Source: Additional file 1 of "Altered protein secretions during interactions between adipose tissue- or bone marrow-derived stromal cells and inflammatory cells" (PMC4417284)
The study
The authors use a mouse ear model to follow bone marrow-derived cells in living animals, both after wounding and after transplanting stromal cells from adipose tissue or bone marrow, and test in culture what proteins stromal and inflammatory cells secrete.

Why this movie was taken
It belongs to the wound-only part, with no stromal cell transplant. C57BL/6 mice were irradiated (6 Gy) and the next day received bone marrow cells from CAG-eGFP mice by vein. One day later a 2.0-mm hole was punched in the centre of each ear. Green is GFP, marking the injected bone marrow cells and cells derived from them; it does not show which blood cell type they are. The ear was filmed under isoflurane with an OV110 fluorescence imaging system, on day 7 after punching, described as real time. The round dark area in the opening view is the hole. Views differ in magnification, and captions are printed on the frames. No scale bar or clock is visible in the two frames checked, and the frame interval is not given.

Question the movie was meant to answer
Where are the GFP-positive bone marrow cells in the punched ear on day 7, and how do they behave in the vessels and tissue near the hole?

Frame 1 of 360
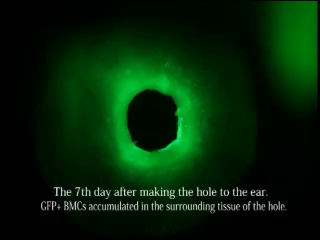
The mouse ear is a thin sheet of two skin layers around a cartilage plate, fed by small arteries, capillaries and veins. Punching it cuts all of these. Injured tissue normally releases chemokines and cytokines that make nearby venular endothelium sticky, so circulating leukocytes roll, arrest and crawl out toward the damage, neutrophils first, then monocytes that become macrophages. Here irradiation depleted the host marrow, and the GFP-expressing donor marrow had been in the animal for about eight days, long enough for early donor blood cell production, probably mostly myeloid. The movie asks where these cells and their progeny are, and how they behave in vessels and tissue near the wound.

On day 7 the hole is still open, and the tissue around it appears to hold a concentrated donor-derived population: GFP signal forms a broad collar around the whole margin and fades into the outlying ear. That gradient fits recruitment or retention at the wound, though one frame cannot separate these from local proliferation. Few individual cells are resolved, and wound crust or inflamed skin may add autofluorescence, especially along the brightest, ragged stretch of edge. GFP gives origin, not cell type, and vessels and flow cannot yet be made out.

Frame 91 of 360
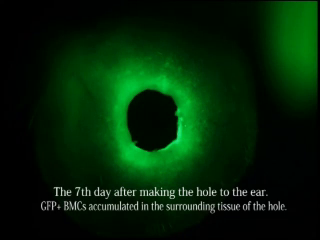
The donor-derived population around the wound gives no sign of movement, but this part of the film cannot test for any. After the first few frames, in which fine detail sharpens slightly, the overview is one unchanging picture, so it is a held still rather than live footage. The fixed margin and collar therefore say where GFP signal lies on day 7, and nothing about whether cells are crawling, circulating or still arriving.

The collar's outer part now resolves into fine points scattered into the neighbouring skin, most clearly on the side with the ragged bright edge. The same bright points stay in place, so this is sharper image rendering rather than new arrivals. The points may be single GFP-positive cells or small clusters, which would favour a real cell infiltrate over purely diffuse autofluorescence, with out-of-focus cells probably adding to the haze. No vessel outlines are visible, so whether any of these cells are still inside vessels remains open.

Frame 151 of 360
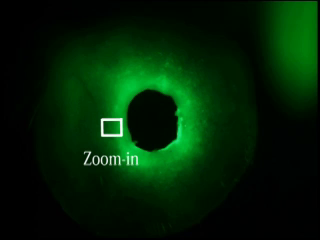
The donor-derived infiltrate cannot change here, because the overview is still the same held picture with only the captions and a marking box altered. It shows where GFP signal lies, and neither recruitment, loss nor motility can be judged from it.

The region marked for closer viewing straddles the collar's outer slope, where GFP signal falls from the dense wound-edge population to sparse outlying skin. If the hole is still near its original 2 mm, this strip lies roughly 0.2 to 1 mm from the cut and is about 0.75 mm wide. In other inflamed skin, leukocytes leave the blood mainly through postcapillary venules in such perfused tissue beside the damage, then crawl toward it. This zone could therefore hold both circulating or wall-adherent cells and cells already in the dermis, with less overlapping fluorescence to hide them. No vessel is resolved here yet, so that remains an expectation for the magnified view to test.

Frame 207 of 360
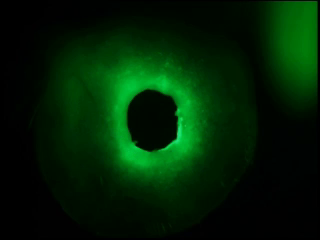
The picture of the donor-derived population is still the same held view, so it again carries no information about movement. Any slightly stronger signal where the frame and caption lay comes from their removal, not from cells arriving.

With that flank uncovered, the infiltrate proves uneven in texture more than in reach. On the flank just uncovered, the collar fades to half its peak at about the same distance from the cut as on the opposite, ragged side, but it holds only about half as many distinct bright points. The ragged side is more speckled, as are the skin above and below the hole. Local differences in cell clustering, perfusion or tissue damage could produce this, as could tilt or focus of the ear, which would blur single cells into haze.

A faint dark line crosses the dim skin beyond this flank. It might be a vessel, since haemoglobin absorbs both excitation and emitted light, but a fold or hair would look similar. A still cannot show whether cells move along it.

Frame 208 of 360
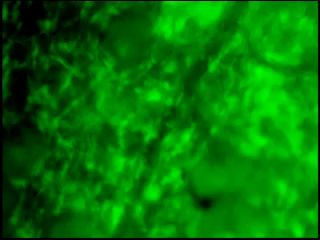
The magnified view supports a dense donor-derived infiltrate within the tissue itself: the collar's haze breaks up into closely packed, patchy GFP-positive bodies, many elongated or irregular. Such shapes suit leukocytes spread or crawling through matrix, perhaps monocyte-derived macrophages or dendritic cells, better than round cells carried in blood. GFP cannot confirm this, and autofluorescent collagen or skin debris could add to the fibrous look. The population thins toward one side, but the hole is not identifiable here, so I cannot say whether that side faces the wound.

A darker band crosses the infiltrate obliquely, with elongated GFP-positive structures lying roughly parallel to it. It may be a blood-filled vessel with cells gathered alongside, although a skin fold or gap between cells is possible. The smooth, dimmer rounded patches could be hair follicles or glands that exclude these cells. This is a change of view, so it shows no movement; later frames must test for flow or crawling.

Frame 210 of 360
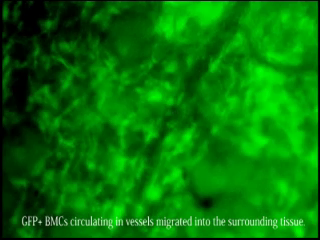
The magnified view is live tissue, and one small donor-derived body already moves through it. On the sparse side, a compact GFP-positive body partly overlapping a stationary one slides toward the outer edge of the field, by rather more than half its own length in two frames. A second compact body lies faintly within the dark oblique band and does not visibly shift. The elongated bodies beside the band and the dim rounded patches keep their shapes, apart from a very slight nudge of the whole field.

The authors' caption now says that circulating cells left vessels and entered the surrounding tissue. The static, irregular bodies fit that outcome, but these frames do not show the passage itself. In other inflamed tissues, crossing a venule wall takes minutes, far longer than two frames if the film is real time. The sliding body is much too quick for crawling through matrix, so it is probably a leukocyte inside a small vessel. Stillness of the others argues that most of the visible signal is not free-flowing cells, but cannot separate wall-adherent from extravasated cells.

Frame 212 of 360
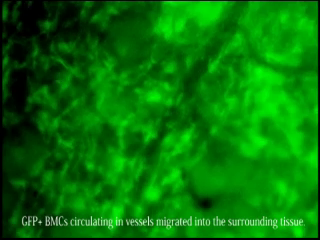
A donor-derived cell is probably being carried through a small vessel on the sparse side. The compact GFP-positive body there moves on toward the outer edge by most of its own length in two frames, while its neighbours stay behind. The body within the dark oblique band barely advances.

The rest of the infiltrate stays in place as a population, with no GFP-positive body leaving its neighbours, changing shape or crossing the band's edge. What little motion they have is shared across the whole field, not only near the bright rounded body. This is probably the ear itself being nudged, perhaps by breathing or the pulse under anaesthesia.

The stillness of these bodies relative to one another fits cells lodged in tissue or firmly attached to vessel walls. Fine texture in the band varies faintly, but two frames are too few to read flow from it.

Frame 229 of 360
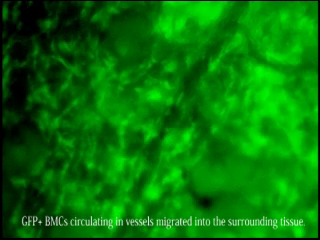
Donor-derived cells move inside at least two channels while the surrounding infiltrate stays lodged. On the sparse side, the compact GFP-positive body slides nearly three of its own lengths toward the outer edge, almost all of it in the first several frames. It then stops and looks dimmer and broader, as if partly covered or out of focus. In the dark oblique band, a second compact body creeps toward the bright rounded body by nearly one length. Faint texture streams past it in the same direction, several times faster.

Blood moving faster than a cell in the same channel is the usual sign of a leukocyte rolling on endothelium, so the band is probably a small perfused venule. A halt by the sparse-side cell would fit arrest or a tight spot in a capillary.

Elsewhere no GFP-positive body visibly crawls or detaches. A branched body on the sparser side keeps the same short projections, which resembles a tissue macrophage or dendritic cell more than a rounded leukocyte, although overlapping cells or fluorescent fibres could mimic it. Seventeen frames are probably about a second, too short to show crawling at several micrometres a minute. No cell is seen leaving a vessel.

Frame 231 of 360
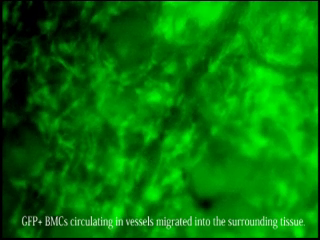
The donor-derived infiltrate moves with the tissue rather than through it. The whole field is displaced very slightly in the same direction, the sparse side at least as much as the tissue around the bright rounded body, while the caption stays fixed. This fits live footage of an ear stirred by breathing or pulse.

The GFP-positive bodies keep their shapes and spacing, as expected of cells held in matrix or attached to vessel walls over a fraction of a second. The compact body on the sparse side remains halted. The one in the dark band shifts by too little to separate from the nudge. Streaks around it change contrast, which fits blood passing it, though two frames cannot show that alone. No exit from a vessel is shown.

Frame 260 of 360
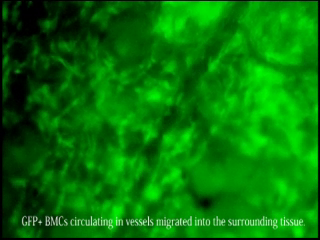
The halted GFP-positive cell on the sparse side is released again. It rests for the first third of the interval, then moves toward the outer edge, jumps more than its own length around frames 248 to 250, and comes clear in the dark gap as a bright, compact body. It then drifts on by most of a length in ten frames. Its brightening is therefore emergence from beneath or within other fluorescent tissue, not arrival from nowhere. Stop, jump and slow drift suit a leukocyte held up in and then freed along a narrow vessel, although no wall is resolved.

In the dark oblique band, faint bright and dark texture streams steadily toward the bright rounded body at roughly 2 to 2.5 cell lengths every six frames. The compact donor-derived cell there creeps about one length the same way over the whole interval. This is probably a leukocyte rolling in a perfused venule. If the hole is still about 2 mm, the drift in the gap is about 1 µm per frame, or 15 to 30 µm per second at 15 to 30 frames per second. That is far too fast for crawling through matrix. Neither cell is seen leaving a vessel.

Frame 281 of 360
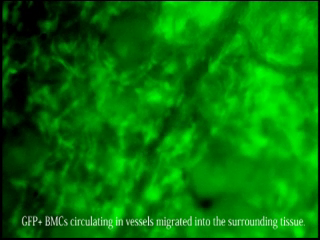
The dark oblique band behaves as a perfused vessel with a definite direction of flow. The compact donor-derived cell inside it advances more than two of its own lengths toward the bright rounded body, clearly faster than before. Faint texture streams past it the same way about three to four times faster. The GFP-positive bodies on both flanks hold their shapes and places, so this is movement of the band's contents. The dark pocket midway along it narrows and partly fills with mottled signal, probably as packed red cells, which absorb light, and occasional labelled cells pass.

A cell lagging behind the blood around it is what rolling on endothelium looks like, so the band is probably a venule near the wound. On the sparse side, the small GFP-positive body continues toward the outer edge, covering about two-thirds of its length over twice as many frames as before, and ends against neighbouring signal. It is slowing, perhaps by adhesion or a narrower channel. No vessel exit is visible.

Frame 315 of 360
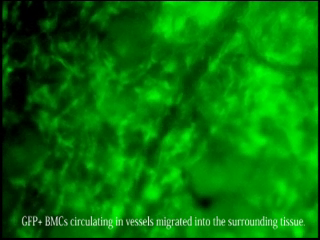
The donor-derived cell in the dark band can be followed as a single cell rolling through the vessel. It advances about four of its own lengths toward the bright rounded body, mostly before frame 300, and then slows. Faint texture keeps streaming past it in the same direction, and the dark pocket reopens behind it, probably filled with light-absorbing red cells. The flanking cells keep their places.

If the hole is still near 2 mm, the cell averages about 1.6 µm per frame, or about 25 to 50 µm per second at 15 to 30 frames per second. Leukocytes in ear venules of healthy mice rolled at about 57 µm per second in other work [PMC7700516], so rolling is a natural reading. The wall and the cell type remain unlabelled.

A fainter, narrow channel on the sparse side carries texture toward the band, as a tributary joining a venule would. Farther out, the small GFP-positive body advances only about half a length, so it is nearly arrested. Still no cell is seen leaving a vessel.

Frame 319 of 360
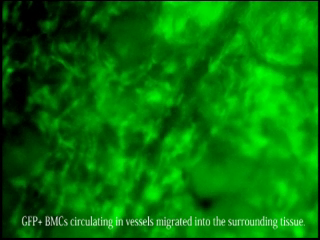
The rolling donor-derived cell nearly pauses on the vessel wall, moving by only a small fraction of its length. In the last step the whole field, including the rounded body, the dark spot and the sparse side, is displaced very slightly together, probably by a pulse or breath.

In that same step the dark pocket behind the cell shortens and its far end fills with faint, patchy signal, while the cells on both flanks keep their outlines. Labelled cells or plasma gaps may have replaced part of the light-absorbing red cell column, but the nudge or a small focus change could produce the same fading. The pocket's changing edge is therefore poor evidence for flow reversing. Neither the cell nor the texture upstream of it runs backward.

A pause while the blood upstream keeps moving suits stepwise rolling, in which bonds between leukocyte and endothelium form and break. No cell is seen crossing into the tissue.

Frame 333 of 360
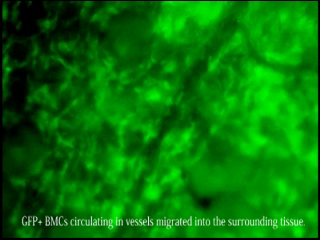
The donor-derived cell in the dark band rolls on toward the rounded body, covering a little more than one of its own lengths in two short advances separated by slower stretches. By the end it lies beside the upper flank of the rounded body. Upstream, faint texture streams the same way, now several times faster than the cell. The patchy signal shifting along the band includes this cell.

The dark pocket lengthens behind it into a more continuous streak, probably as light-absorbing red cells refill the vessel. Blood therefore runs steadily one way while the cell itself moves in starts and stops, which points to adhesion on the wall rather than to stuttering flow. The flanking GFP-positive cells keep their outlines and places, and none crosses into the tissue.

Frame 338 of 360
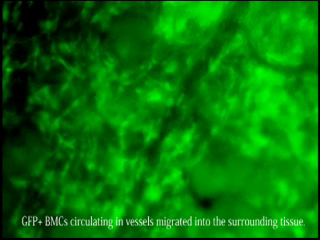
The rolling donor-derived cell halts beside the rounded body and does not advance over this interval. Faint texture farther up the dark band still streams toward it, so the pause belongs to the cell, probably through firmer bonds with the endothelium, rather than to the blood.

The band's dark streak breaks up, as its pocket becomes more compact and mottled signal separates it from the slot beside the rounded body. A few labelled cells or a plasma gap may have come between stretches of light-absorbing red cells. The tissue is also nudged very slightly as a whole during this change, so altered focus or overlap may contribute.

The flanking GFP-positive cells keep their shapes and neighbours, as expected of cells held in matrix or on vessel walls. None crosses into the tissue.

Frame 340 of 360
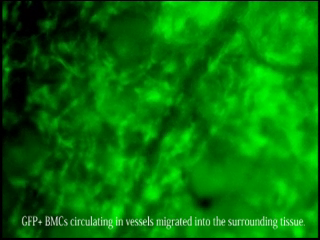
The ear is nudged again as a whole, and the donor-derived cells go with it. Almost nothing differs in the first step. In the second, the GFP-positive bodies on both flanks, the rounded body, the dark spot and the sparse side all shift very slightly together, the sparse side least. The rolling cell in the dark band stays beside the rounded body and gains no clear ground beyond that shift, so it remains paused.

In the same step the compact dark pocket looks longer and joins more smoothly with the dark streak on its side away from the rounded body. A pulse or breath may have pushed light-absorbing red cells together, but fine detail also softens slightly, so a focus change or altered overlap of tissue layers could do the same. The pocket's abrupt changes are therefore weak evidence about flow. The flanking cells keep their shapes and neighbours, and none enters or leaves the band.

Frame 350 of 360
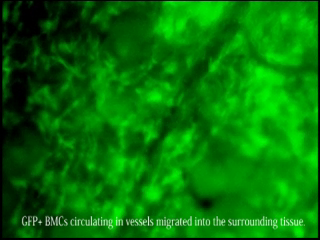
The paused donor-derived cell lets go and moves again. It sits beside the rounded body for more than half the interval, then from about frame 347 advances by more than its own length along that body's flank. Faint texture upstream keeps streaming the same way, and the flanking GFP-positive cells and branched body stay put, so the vessel's contents are moving and not the tissue. Release after a halt suits a leukocyte whose bonds with the endothelium break under flow.

The broad dark pocket narrows to a slim streak, probably as light-absorbing red cells are redistributed. A fine, straight GFP-positive line beside the streak becomes clearer toward the rounded body. It could be a stretched cell or autofluorescent fibre along the vessel edge, or labelled cells or a plasma layer along one side. No cell crosses into the tissue.

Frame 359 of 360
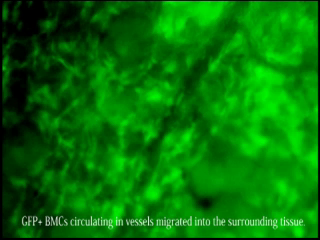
Donor-derived cells end the film travelling at two very different speeds. In the dark band, the rolling cell covers nearly two of its own lengths in nine frames, its fastest stretch, and passes alongside the rounded body. Blood texture still streams the same way upstream, so the band keeps one direction of flow while its dark pocket broadens and fills.

On the denser side, GFP signal flashes along another channel around frames 352 to 356. A hazy streak appears upstream, a compact body follows at a fork two frames later, and a streak then lies in one of the two branches. This is probably one cell carried freely in fast blood, about ten lengths in two frames, or one to two millimetres per second at 15 to 30 frames per second if the hole is still 2 mm. Passing from a stem into a branch suggests an arteriole, but three sightings of one cell cannot prove it.

The fine line beside the band stays straight and in place, so it is more likely a stretched cell or fibre along the vessel edge than drifting leukocytes. The flanking cells and branched body do not move. Exit from vessels, which the caption states, is inferred from where the cells lie; no crossing is seen.

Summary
Wounded skin calls in blood leukocytes: damage signals activate nearby venules, and cells roll, arrest, cross the wall and settle in the dermis. That sequence is known from other work; on day 7 this movie shows cells moving in vessels and cells already lodged beside them, but no step across the wall. No clock is given, so times are frame numbers.

Frames 1–207 are a held still: donor-derived (GFP) signal forms a broad collar around the open hole, fading into outlying skin. From frame 208 the magnified view is live. It breaks the haze into crowded, often elongated or branched bodies, which keep their shapes and neighbours to frame 359 apart from small nudges of the whole ear. Between them run perfused channels. In the dark oblique band, blood texture streams one way throughout, and one GFP-positive cell travels about 13 of its own lengths the same way between frames 210 and 359, several times slower and with pauses (315–319, 333–345). A second cell on the sparse side slides (208–220), halts (to about 240), jumps into a dark gap (248–250) and slows again. Around frames 352–356 a third probably flashes past a fork in another channel.

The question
The movie answers much of it. "Where": GFP signal is concentrated around the whole wound margin (1–207), and the magnified texture suggests many cells lie within the tissue (208–359), although autofluorescence is not excluded. "How they behave": most bodies stay put, as tissue-resident or wall-attached cells would over seconds, while a few move in vessels. If the hole is still about 2 mm, the band's cell averages about 1.3 µm per frame, or 20 to 40 µm per second at 15 to 30 frames per second, which fits rolling (about 57 µm per second in healthy mouse ear venules, PMC7700516). Vessel walls are not labelled, the true frame rate is unknown, and no cell is seen leaving a vessel. The caption's migration into tissue is an inference from position.

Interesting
1. The cell in the band stops and starts while blood upstream keeps streaming past (clearest at frames 333–350). This points to adhesion on venular endothelium. Confidence in the movement is high, and in rolling moderate. Labelled endothelium, a known frame rate and blocking of P- and E-selectin would test it.

2. Three channels seem to play different parts: a venule-like band with slow flow, a narrow side channel on the sparse side whose contents run toward the band, and a forked channel with a very fast cell heading into a branch (352–356), as in an arteriole. Confidence is moderate for the first two and low for the third, which rests on one cell. Intravenous dextran and faster imaging would decide.

3. Branched or elongated bodies dominate the static population (clearest at frames 208–229), whereas the moving cells are compact. This suggests tissue macrophages or dendritic cells beside circulating leukocytes. Confidence is low, since overlap, collagen or autofluorescence could look similar. Staining for GFP with F4/80, CD11c and Ly6G, ears with unlabelled marrow, and hours-long tracking would identify them and show whether they crawl or cross vessel walls.

